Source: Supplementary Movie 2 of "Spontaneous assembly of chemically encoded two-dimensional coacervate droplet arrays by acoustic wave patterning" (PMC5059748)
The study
The authors mix oppositely charged polymers or biomolecules in water, so that they separate into dense, water-rich coacervate droplets, inside a chamber with two orthogonal pairs of piezoelectric transducers. They study how acoustic standing waves position the droplets and how droplet composition affects their behaviour. There are no cells.

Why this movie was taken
It belongs to the part on the behaviour of trapped droplets of different compositions on PEG-coated glass. The droplets are made by adding PDDA (a positively charged polymer, 8.5 kDa) to carboxymethyl-dextran (CM-D, a polysaccharide) with the field on (6.76/6.78 MHz, 10 V). Single-panel, greyscale optical microscopy with no fluorescent marker; the large round objects are single droplets in water. The paper does not name the smaller features inside them. Recording lasts 15 min, played at x100 and 20 frames per second, so about 5 s per frame. No clock or scale bar; half the acoustic wavelength is about 110 µm.

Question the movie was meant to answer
How do PDDA/CM-D droplets behave over time while held in the acoustic field?

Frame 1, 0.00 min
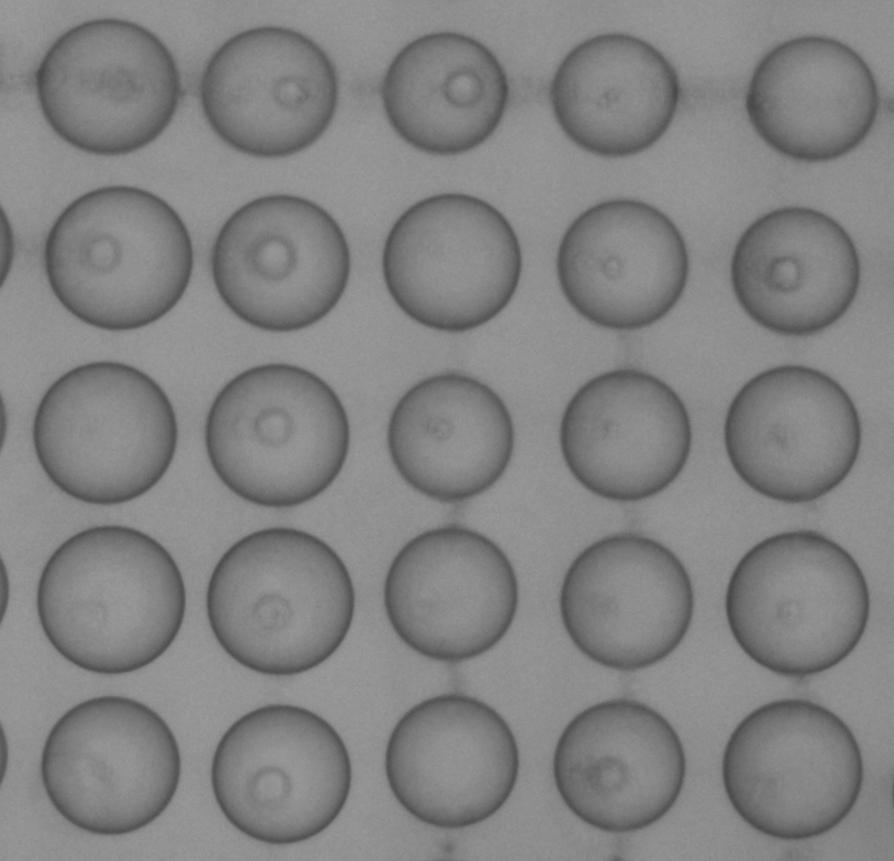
The movie shows a liquid-liquid phase-separated system with no cells. Positively charged PDDA chains pair with negatively charged carboxymethyl-dextran, and the release of their small counterions helps drive both polymers into a dense but water-rich coacervate, leaving a dilute phase around it. Such droplets normally sink, fuse and coarsen into one layer. Here two crossed standing waves push the denser liquid toward pressure minima, so fusion is largely confined to each trap. The experiment asks whether droplets of this composition stay put, and stay uniform, over 15 minutes on PEG-coated glass, which should limit wetting.

Droplet formation and capture are already well advanced. About one droplet occupies each site of a near-square lattice, and if the spacing is the stated 110 µm, each is roughly 80 to 95 µm across. Their smooth, round outlines indicate liquid bodies shaped by interfacial tension, with clear gaps preventing neighbours from merging. Faint haze bridging some neighbours is probably fine coacervate still gathering along the nodal lines.

The interiors differ: many droplets contain a small ring or smudge, while others look empty. These could be pockets of dilute phase, unmerged small droplets, or contact patches at the glass; this single frame cannot distinguish them.

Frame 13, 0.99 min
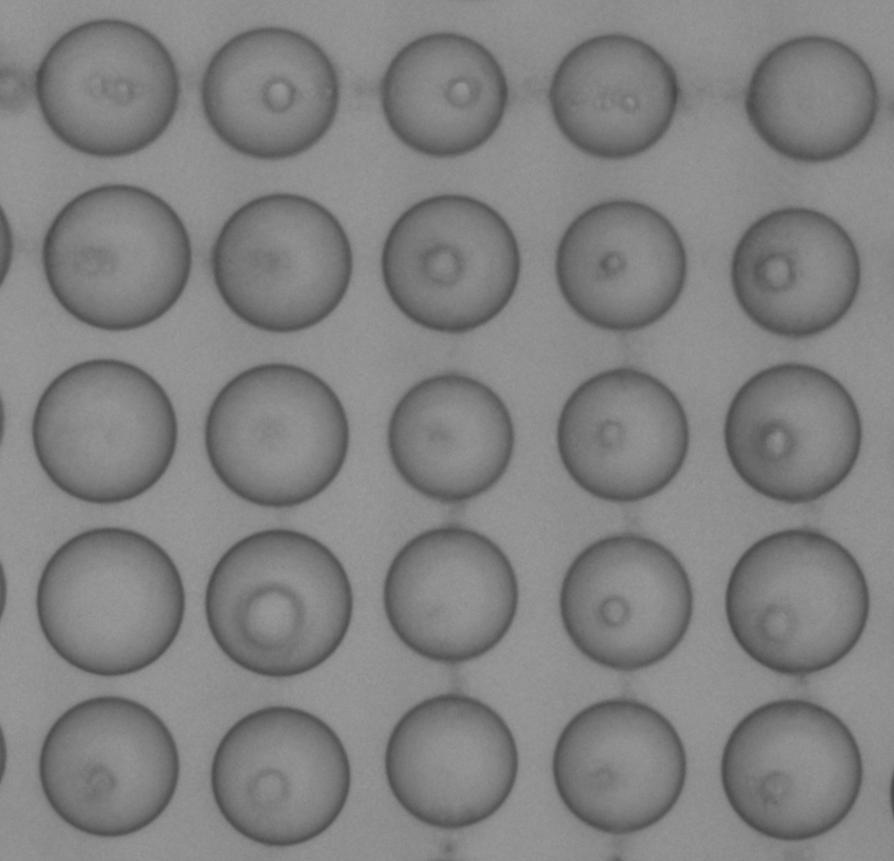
The array is holding steady, but the inside of nearly every trap keeps turning over. Each large droplet keeps its site and its gap to its neighbours. Within about 10 s, small ring-edged bodies appear, enlarge or vanish, out of step between traps. In the middle row, the fourth droplet gains a ring that swells and has been replaced by a smaller one by 0.66 min; the third droplet in the row above stays clear until about 0.8 min, then gains one that grows.

This makes fixed contact patches at the glass unlikely. Probably fine coacervate still suspended in the trap gathers over the large droplet, fuses into a satellite and then merges with it. Similar small bodies lie along the nodal haze in the top row, even outside the large droplets, which supports this. The hosts are growing as it predicts: the middle row's fourth widens by about 1% as its large ring goes, and the bottom row's first by about 1% at 0.66 min as its ring goes. A satellite a third of the host's diameter would add about that much, whereas a dilute-phase vacuole escaping from inside should shrink the host.

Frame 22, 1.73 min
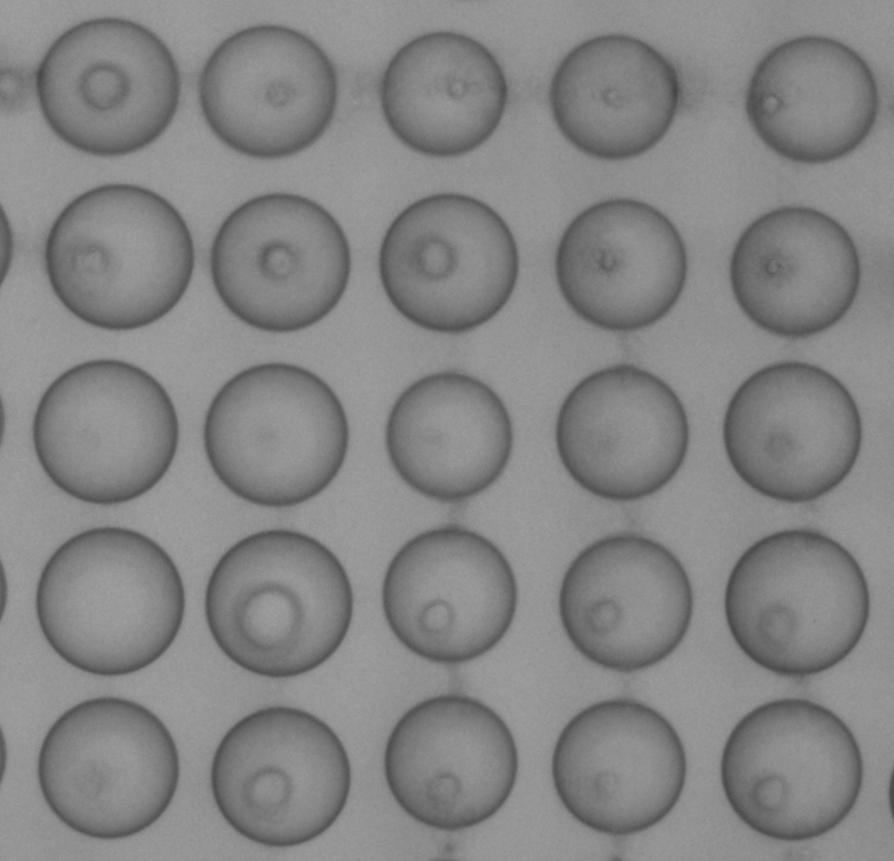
Each trap seems to repeat the same cycle, with small bodies gathering slowly, fusing into one and then disappearing abruptly. In the top row's first droplet, a loose cluster tightens into a clump by about 1.3 min and rounds into a single, larger ring by 1.65 min, as liquid bodies do when they coalesce. In the middle row, the fourth droplet's ring enlarges by 1.65 min and is gone about 5 s later. Below it, the ring is lost by 1.15 min and a new one takes over half a minute to build.

New rings return to nearly the same spot, often off-centre, so something local, probably the field or streaming, collects them there. The top row's last droplet gains its first clear body at the edge facing the nodal haze, which favours outside supply over internal vacuoles. The abrupt loss fits a thin water film draining until satellite and host merge.

The cycle is not uniform: the second droplet of the fourth row keeps its large ring throughout, and its width stays constant, while its left neighbour stays mostly clear. Positions hold, but several hosts that lose a ring grow slightly: the second row's third, the fourth row's last and the bottom row's first each widen by roughly 0.7% over this interval.

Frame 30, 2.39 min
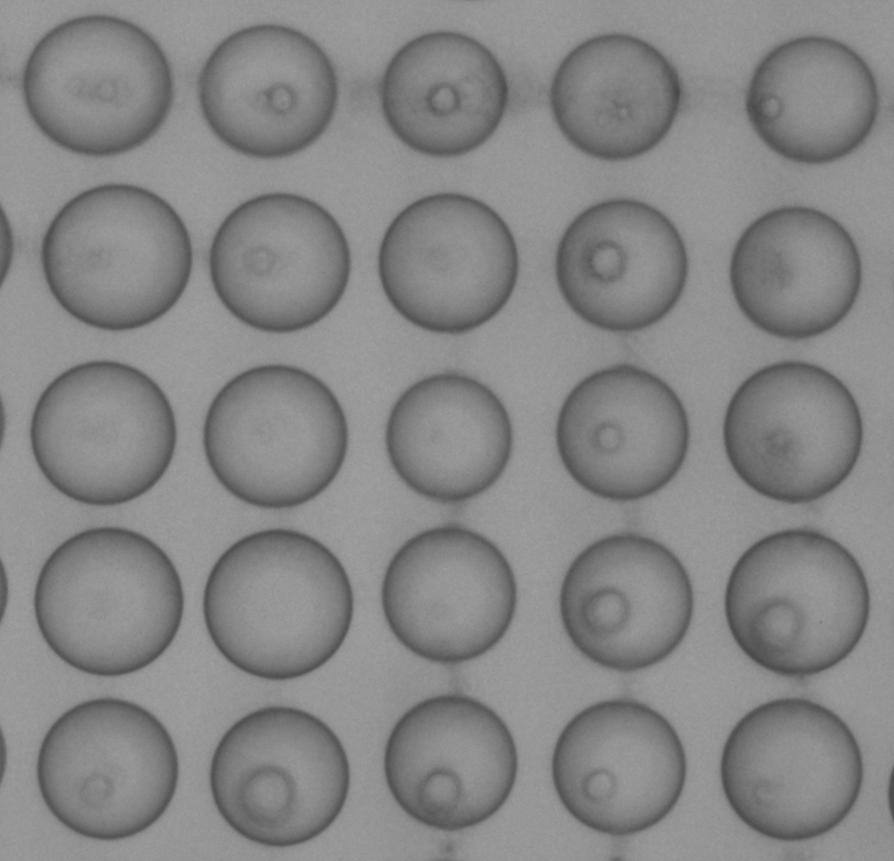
Outside coacervate now visibly joins a host, strengthening the supply-and-merge explanation. The small body beside the top row's first droplet persists until 2.06 min. By 2.14 min it has gone, along with the host's inner ring, and the host has widened by about 3% and jumped roughly 6 µm along the nodal line toward where the body lay. Its slightly oval shape persists to 2.39 min, perhaps because acoustic forces stretch it or relaxation is slow.

The fourth row's second droplet loses its long-lived large ring between 2.31 and 2.39 min, and its outline widens by about 1.6% in that step after staying constant while the ring enlarged. That fits an absorbed satellite; an escaping water vacuole should not enlarge the droplet. Its left neighbour briefly gains a ring near 2.14 min, so both apparent exceptions are probably cycling too, at different rates.

Refilling can be fast: the second row's second droplet loses its ring by 2.06 min and has a new one by 2.39 min. The top row's fourth droplet still holds unmerged fine bodies, so supply continues.

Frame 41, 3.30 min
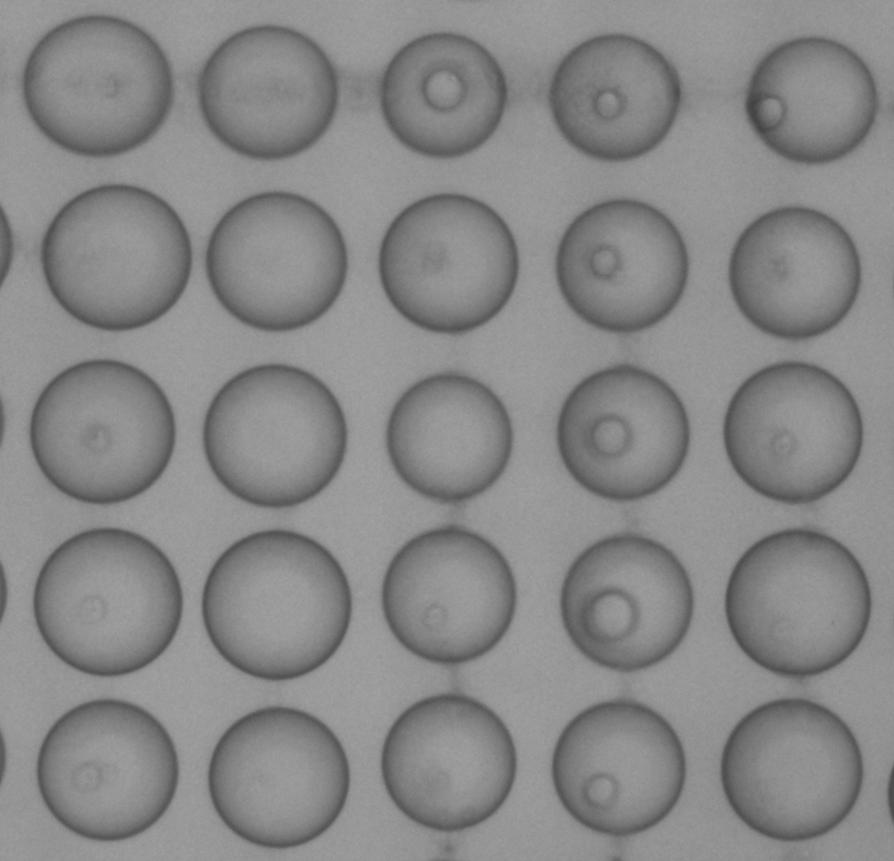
Small bodies are fusing with each other before they fuse with the host, so each trap builds one satellite in steps. In the top row, the fourth droplet holds two touching bodies at 2.72 min and one by 2.80 min; the last droplet's paired bodies at 2.97 min become one larger body by 3.13 min. Such prompt merging and rounding indicates that they are still fluid, probably fine coacervate.

Growth takes tens of seconds, whereas loss is complete within one frame step of about 5 s. The large rings vanish by 2.80 min in the bottom row's second droplet, by 2.97 min in the fourth row's last, and by 3.30 min in the bottom row's third. All three hosts widen by about 1% in the same step, which is what absorption of a satellite predicts in sign and timing. The gain is smaller than a sphere as wide as the ring would give, so the dark rim probably overstates the satellite's size.

Meanwhile, the fourth row's fourth satellite keeps enlarging, while small, faint ones elsewhere vanish early. Size alone therefore does not trigger merging; random rupture of a thin separating film could explain this spread. The lattice holds.

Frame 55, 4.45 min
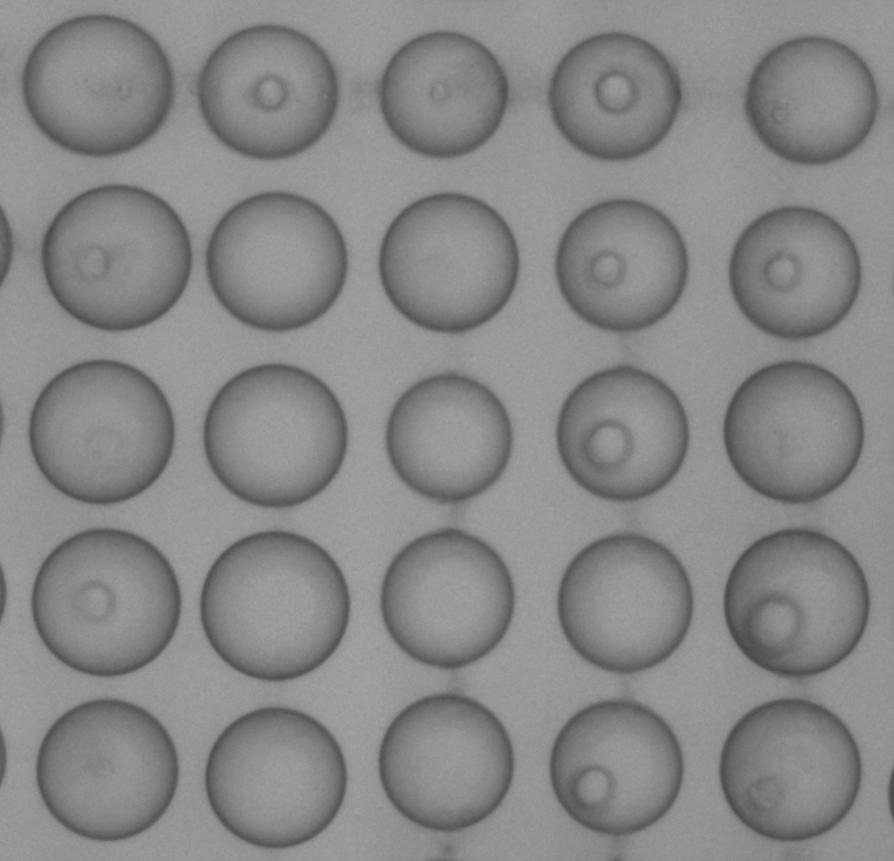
Some traps appear to receive little fine material while others are still well supplied, so the fusion cycle is becoming uneven. In the second column, every droplet below the top row stays clear or nearly so throughout, including two that carried rings at 2.39 min. The fourth row's fourth droplet loses its very large ring between 3.46 and 3.54 min and widens by just over 2% in that step. It keeps a faint smudge until 4.04 min, then clears without building another.

Supply continues along the hazy top nodal line. The third droplet there loses a large ring by 3.63 min and widens by about 1%. The second shows a ring at 3.87 min, loses it by 4.04 min and has another at 4.45 min; the fourth's cluster of small bodies becomes one round ring between 4.29 and 4.45 min. The fourth row's last droplet also builds a large ring, so haze is not the only predictor.

The middle row's fourth ring persists, consistent with a variable fusion barrier. Exhausted internal water pockets could also leave droplets clear, but they would not make hosts widen as rings go, so absorbed coacervate is favoured. The lattice holds.

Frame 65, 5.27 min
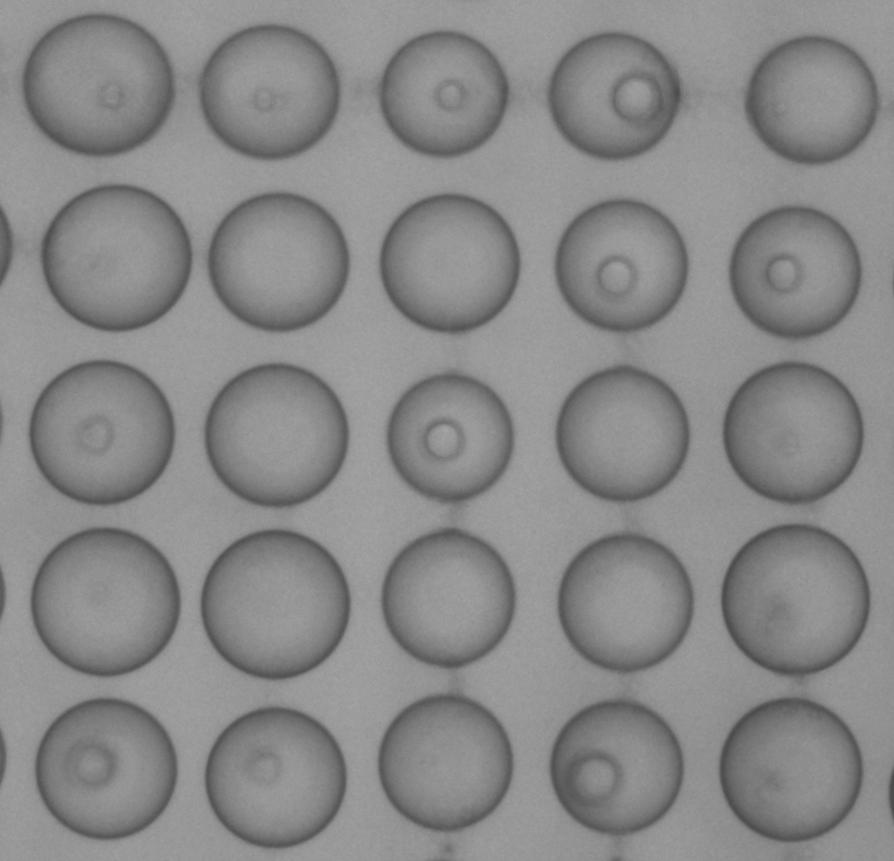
The droplets are still absorbing satellites, and some traps refill within about 10 s, so supply is patchier and faster than the slow build-up described earlier. The fourth row's last droplet loses its large ring between 4.70 and 4.78 min and widens by nearly 2%, leaving a smudge; a new ring is there by 5.03 min and gone by 5.27 min, with a further gain of about 0.5%. The middle row's fourth droplet finally loses its long-lived ring by 4.86 min and widens by about 0.9%, and the bottom row's last loses one by 4.95 min and widens by about 1%. These repeated gains fit absorbed coacervate.

The middle row's third goes from clear to a sharp ring by 5.03 min, perhaps because a preassembled body drifted in.

The top row's first droplet supports supply from outside: after its ring disappears, small bodies lie near the edge facing the nodal haze at 5.03 min, then further inward, and one ring remains at 5.27 min.

The bottom droplet of the second column carries a faint ring at 4.78 min and another at 5.27 min, so even a trap that had looked empty still receives some material. The lattice holds.

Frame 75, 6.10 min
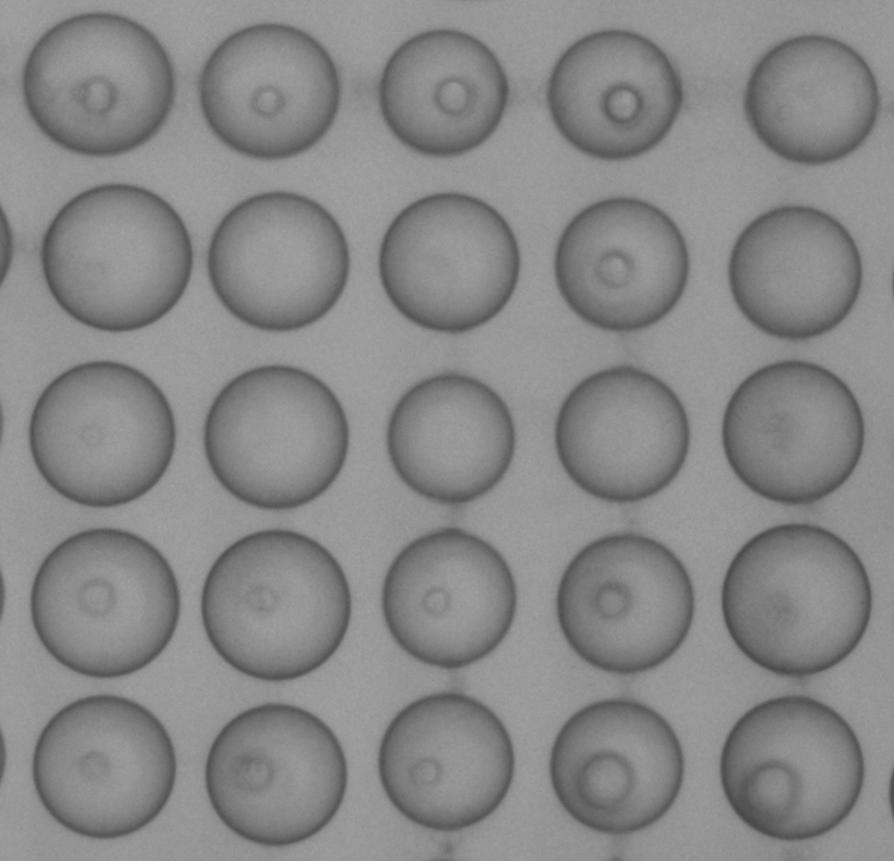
Nearly every trap is still cycling, and some fresh satellites seem to arrive ready-made from another depth. In the second row, the third and fourth droplets each show a broad, blurred ring at 5.52 min that has become one tight, sharp ring 5 s later, as a round droplet does when it moves into focus. The fourth row's fourth droplet is clear until 5.77 min, has a broad, uneven patch at 5.85 min, then a ring that sharpens by 6.02 min. This could be another arriving droplet or several fine bodies fusing there.

The top row's first droplet twice carries two bodies that become one, consistent with stepwise fusion. Its fourth droplet loses a large ring between 5.77 and 5.85 min, widening by about 1.2%, yet has a compact replacement by 5.93 min. The bottom row's first loses a large ring by 5.93 min and widens by about 0.9%, and the second row's last by 6.10 min with about 0.8%. The bottom row's fourth satellite, by contrast, survives and enlarges while its host keeps its width, so film rupture still looks variable.

The second column's middle droplet carries a ring from about 5.44 to 5.85 min, and the one below gains a longer-lasting ring, confirming renewed activity there. The gains at ring loss are small but repeatable, and favour absorbed coacervate. The lattice holds.

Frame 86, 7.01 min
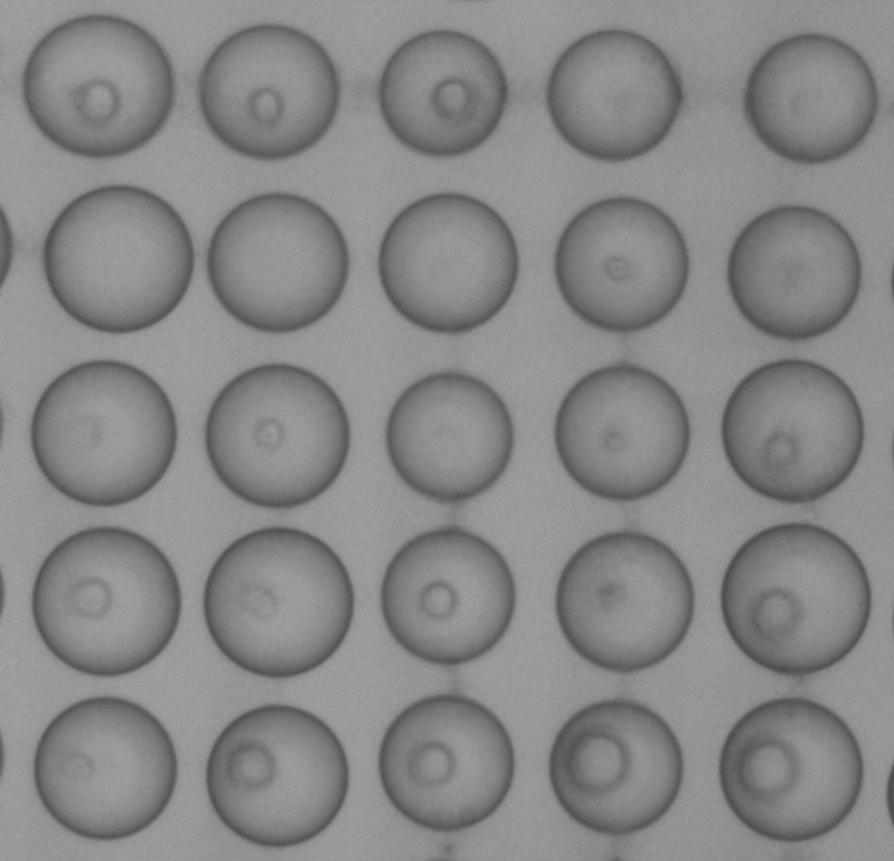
Individual traps are fusing and refilling within seconds at the same spot. The middle row's fourth droplet is clear at 6.10 min, has a diffuse patch by 6.26 and a small ring at 6.43. That ring is gone at 6.51, and a much larger one stands there 5 s later, too fast for gradual growth, so a body probably arrived already assembled. The large ring is gone by 6.68, and a new smudge rounds into a small body by 7.01. The host widens by about 0.6% as the large ring goes, the direction expected for a satellite joining it and not for water escaping.

The top row's fourth and the second row's fourth droplets lose large rings together by 6.76 min and widen by about 1.2% and 0.7%.

Merging otherwise stays independent between neighbours. The second row's last droplet gains and loses a small ring by 7.01 min, whereas the last two bottom-row satellites keep growing and move inward, which again argues against a fixed size threshold. The lattice holds.

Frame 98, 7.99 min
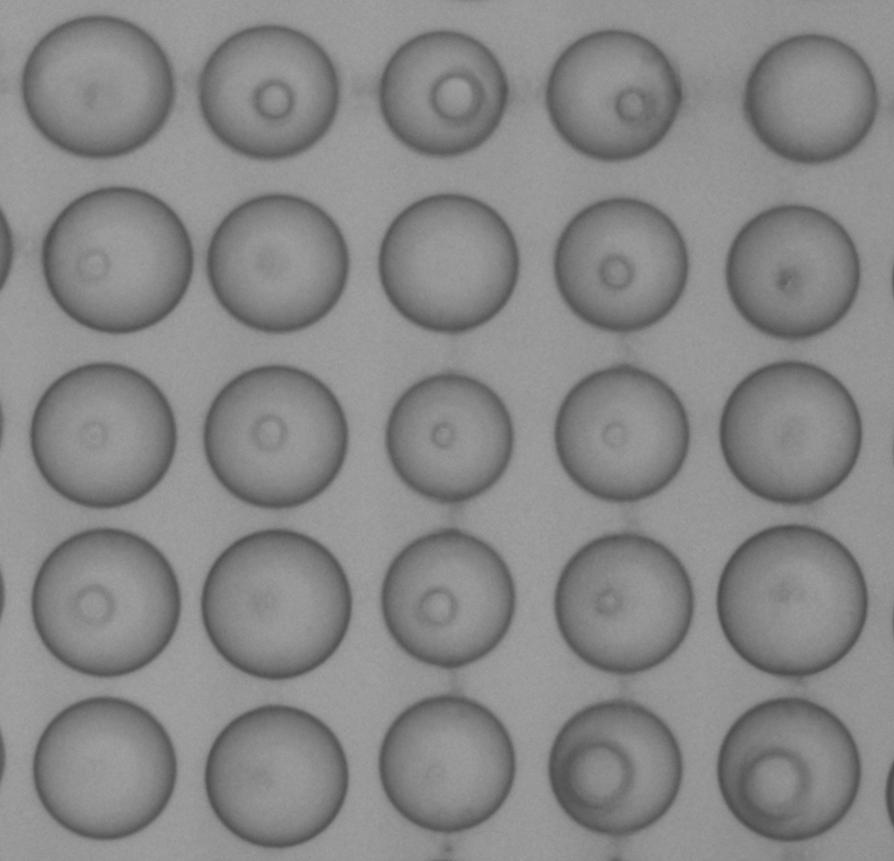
Satellites of similar size are meeting different fates, so the fusion barrier still looks variable. In the bottom row, the third droplet loses its ring by 7.34 min and the second by 7.66 min, while the last two satellites persist and enlarge slightly. These two stay off-centre and shift sideways instead of continuing inward; streaming or the field could be moving them.

Turnover elsewhere is faster. The fourth row's last droplet loses a ring by 7.17 min, shows another by 7.66 and has only a smudge by 7.99. The top row's fourth goes from a speck to a ring by 7.34 min, then holds small bodies on its haze-facing side, consistent with continued outside supply. Its row's first droplet loses its ring by 7.42 min.

The bottom row's third and second hosts widen by about 0.6% and 0.8% as their rings go, small but clear gains that fit merging coacervate. The bottom row's last satellite offers a larger test: about half its host's diameter, it should widen the host by roughly 4% if it is a coacervate sphere and fuses. The lattice holds.

